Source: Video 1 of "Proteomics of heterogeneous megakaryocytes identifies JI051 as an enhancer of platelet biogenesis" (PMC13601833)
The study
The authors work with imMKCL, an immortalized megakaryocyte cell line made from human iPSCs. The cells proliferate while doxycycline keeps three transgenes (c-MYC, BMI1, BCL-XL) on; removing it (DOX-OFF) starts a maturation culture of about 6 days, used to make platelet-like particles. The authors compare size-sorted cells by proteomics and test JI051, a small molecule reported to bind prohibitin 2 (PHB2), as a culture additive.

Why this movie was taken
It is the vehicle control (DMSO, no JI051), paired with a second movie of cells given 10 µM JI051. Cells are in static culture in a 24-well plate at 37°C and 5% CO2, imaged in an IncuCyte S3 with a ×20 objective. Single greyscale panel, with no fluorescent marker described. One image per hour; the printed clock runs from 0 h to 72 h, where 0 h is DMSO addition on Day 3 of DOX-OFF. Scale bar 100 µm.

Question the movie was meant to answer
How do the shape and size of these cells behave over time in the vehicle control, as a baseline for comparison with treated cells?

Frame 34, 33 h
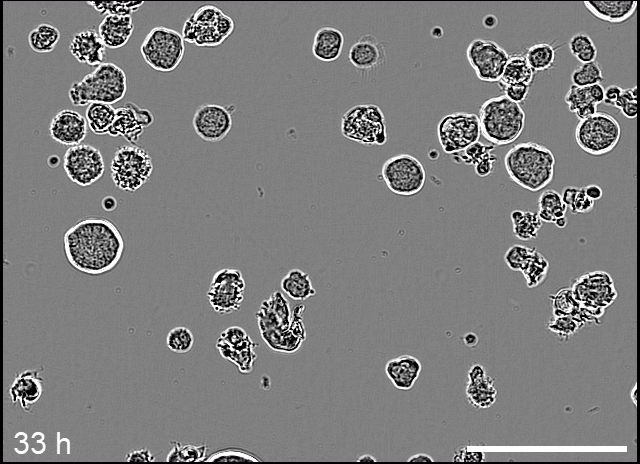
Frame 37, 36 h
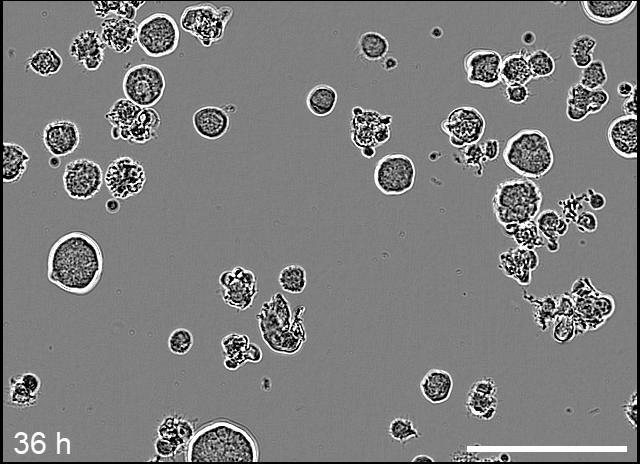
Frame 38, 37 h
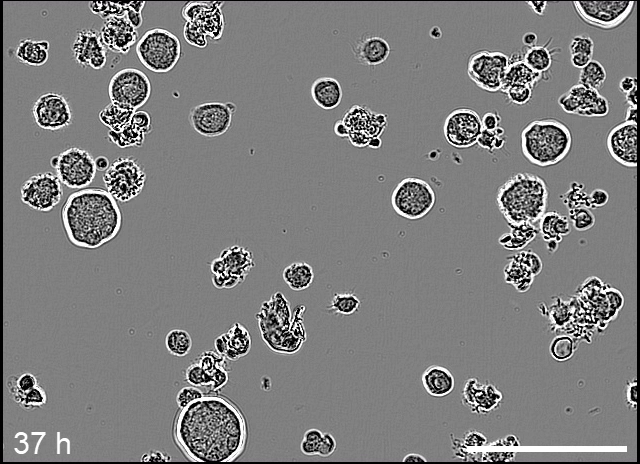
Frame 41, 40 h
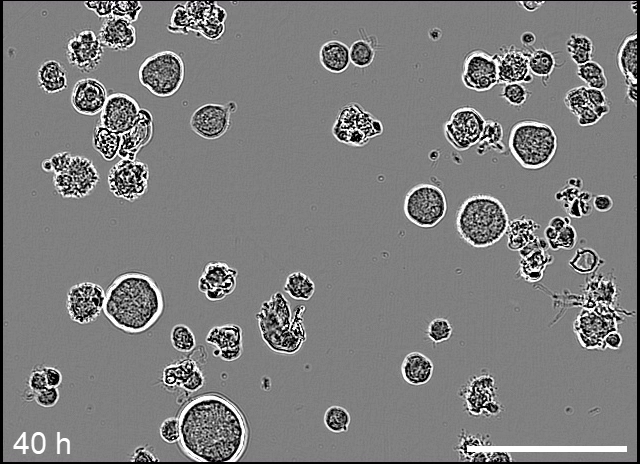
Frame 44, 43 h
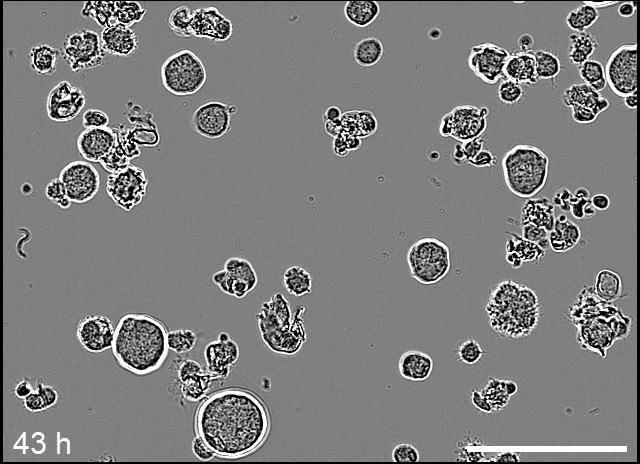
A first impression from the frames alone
A brush-like fringe lasting hours precedes a three-way cleft, then blebbing, then smoothing. Seen: the cell is angular at 33 h, rough at 34 h, and carries a fine, regular radial fringe from about 36 to 41 h while rounding up. It is in three lobes at 42 h, coarsely blebbed at 43 h, and later smooth and single. Established: rounding with fine surface projections, furrowing, blebbing and smoothing is the usual order through mitosis and its exit, and polyploid megakaryocytes use multipolar spindles. Inference: the fringe may mark a long mitotic-like state before a failed multipolar cleavage, which would make an attempted endomitosis readable without labels. A fringe lasting 5 h or more would be a very long mitosis, so an unrelated contractile episode is the main rival.

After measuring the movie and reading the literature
A large cell briefly splits into three lobes
One large platelet-forming precursor cell became very round, pinched into three unequal lobes, blebbed and was one smooth cell again within about two hours, but surface roughness led straight into such a cleft in only one of the five large rough cells followed.

Megakaryocytes become polyploid by entering mitosis without completing division. What would test that here, labelled DNA, spindle, ploidy and faster frames, is missing, so mitosis and polyploidy remain inferences.

The shape sequence is real in one cell. Cell B is rough and irregular at 34-39 h, round at 40-41 h, three-lobed at 42 h, blebbed at 43 h and a single smooth cell from 44-45 h until at least 52 h. A similar neighbour is smooth in the same frames, arguing against focus or compression. A second cell, A, formed a two-lobed furrow at 26-27 h and was single at 28 h. Thus 2 of 2 fully visible furrows reversed, one of them three-way. Two further candidates are cut by the frame edge.

The reader's long fringe should be split. Roughness peaks at 36 h (20.8 against mostly 5-8 in the neighbour) while the outline is irregular, then falls as the cell rounds. A several-hour mitosis is not required. The short final fringe is visible by eye, but its indices lie within the control range. The roundness (0.016, 0.014) is below 30 control frames from two cells, but B is also below them at 45-46 h (0.019, 0.018), and cell A was not unusually round before its furrow. Rounding therefore supports mitosis only modestly.

Roughness is not a dependable predictor. It led directly into a cleft in 1 of 5 large rough cells: B. A was rough at 11-16 h, then mostly smooth for hours before furrowing. D showed only an ambiguous notch. C was rough at 63-72 h with no cleft before filming ended. One cell in the JI051 film elongated instead. Against this, roughness came some hours before both clear furrows, so a loose link survives.

I favour a reversed multipolar cleavage for B at about 65%. Giant interphase blebs (about 25%) are the main rival, and hourly frames cannot exclude division and re-fusion. Lobe volume, which would help, could not be measured reliably.

The passages of the source paper and review history that I read do not mention this; the Fig 4A stills could not be opened. Furrow regression in endomitosis is established. The nearest opened paper, on hepatocytes, states that megakaryocytes lack ingression after their first endomitosis. What is left as new is one unlabelled three-way example, interesting only if the cell was already polyploid. H2B and tubulin imaging with ploidy would settle it; interphase chromatin during lobing would refute it.

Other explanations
For the lobing:
1. Interphase contraction or giant blebs, no mitosis (about 25%). For: blebbing is common here, no DNA seen, B is blebbed at 43 h, and its roundness is nearly matched at 45-46 h. Against: narrow clefts after rounding and rapid return to one smooth body.
2. True division and re-fusion of daughters (about 5%). Hourly frames cannot separate this from furrow regression.
3. Three cells in contact (about 3%). Against: one sphere before and one body of similar diameter after (33.5 and 35.2 um). Lobe volumes were not measured reliably.
4. Imaging artefact (about 2%). Against: neighbour C stays smooth in the same frames.
For the roughness:
5. The whole 34-41 h is one long mitotic-like state (about 15%). For: it runs into the rounding, and roughness preceded both clear furrows. Against: irregular outline to 39 h; a smooth gap of several hours in A; no clear cleft in C, D or the V2 cell. The remaining 15% is undecided.

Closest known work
Nearest opened: PMC11090133 (human hepatocyte endomitosis). Same: furrow forms then regresses to one cell. Its introduction states that megakaryocytes furrow and regress in the first endomitosis, with no ingression in later cycles (citing Geddis 2007, Gao 2012). Different: labelled hepatocytes; here one three-lobed and one two-lobed event in an unlabelled megakaryocyte line.
PMC9957731 (opened; polyploid giant cancer cells): multipolar and restitution endomitosis with labelled chromatin and spindle. Different cells.
PMC12194186 (opened; imMKCL): time-lapse from Day 3.5; cells are said to stop dividing and become polyploid; no furrowing in the passages seen.
PMC3306542 (Gao 2012): tried, not available, so known only by citation.
PMC3021501: abstract opening only.
Left as new: an unlabelled example of a three-way reversible cleft in one large imMKCL cell late in maturation. The classical megakaryocyte time-lapse papers could not be opened, so it may already be in print.

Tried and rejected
Whole-field segmentation merged touching cells and mis-assigned the target. Edge roughness in um did not separate fringed from smooth cells. The outer-fringe index did not separate 40-41 h from controls. Lobe segmentation failed twice. My first draft said exceptional roundness occurred only before the cleft; the 45-46 h values contradict this and it is withdrawn. Frames with neighbours in contact (for example B at 30 and 48 h) gave unreliable fits. Possible furrows at the left edge (52-55 h, single by 59 h) and right edge (54 h, round at 55 h) are cut off and not counted as clear; neither showed a fringe in the frames visible. A large cell that is probably B roughened again at 59-61 h; outcome and identity were not followed, so it is not in the count. C leaves the right edge at about 57 h, so its identity at 63-72 h is likely, not certain.

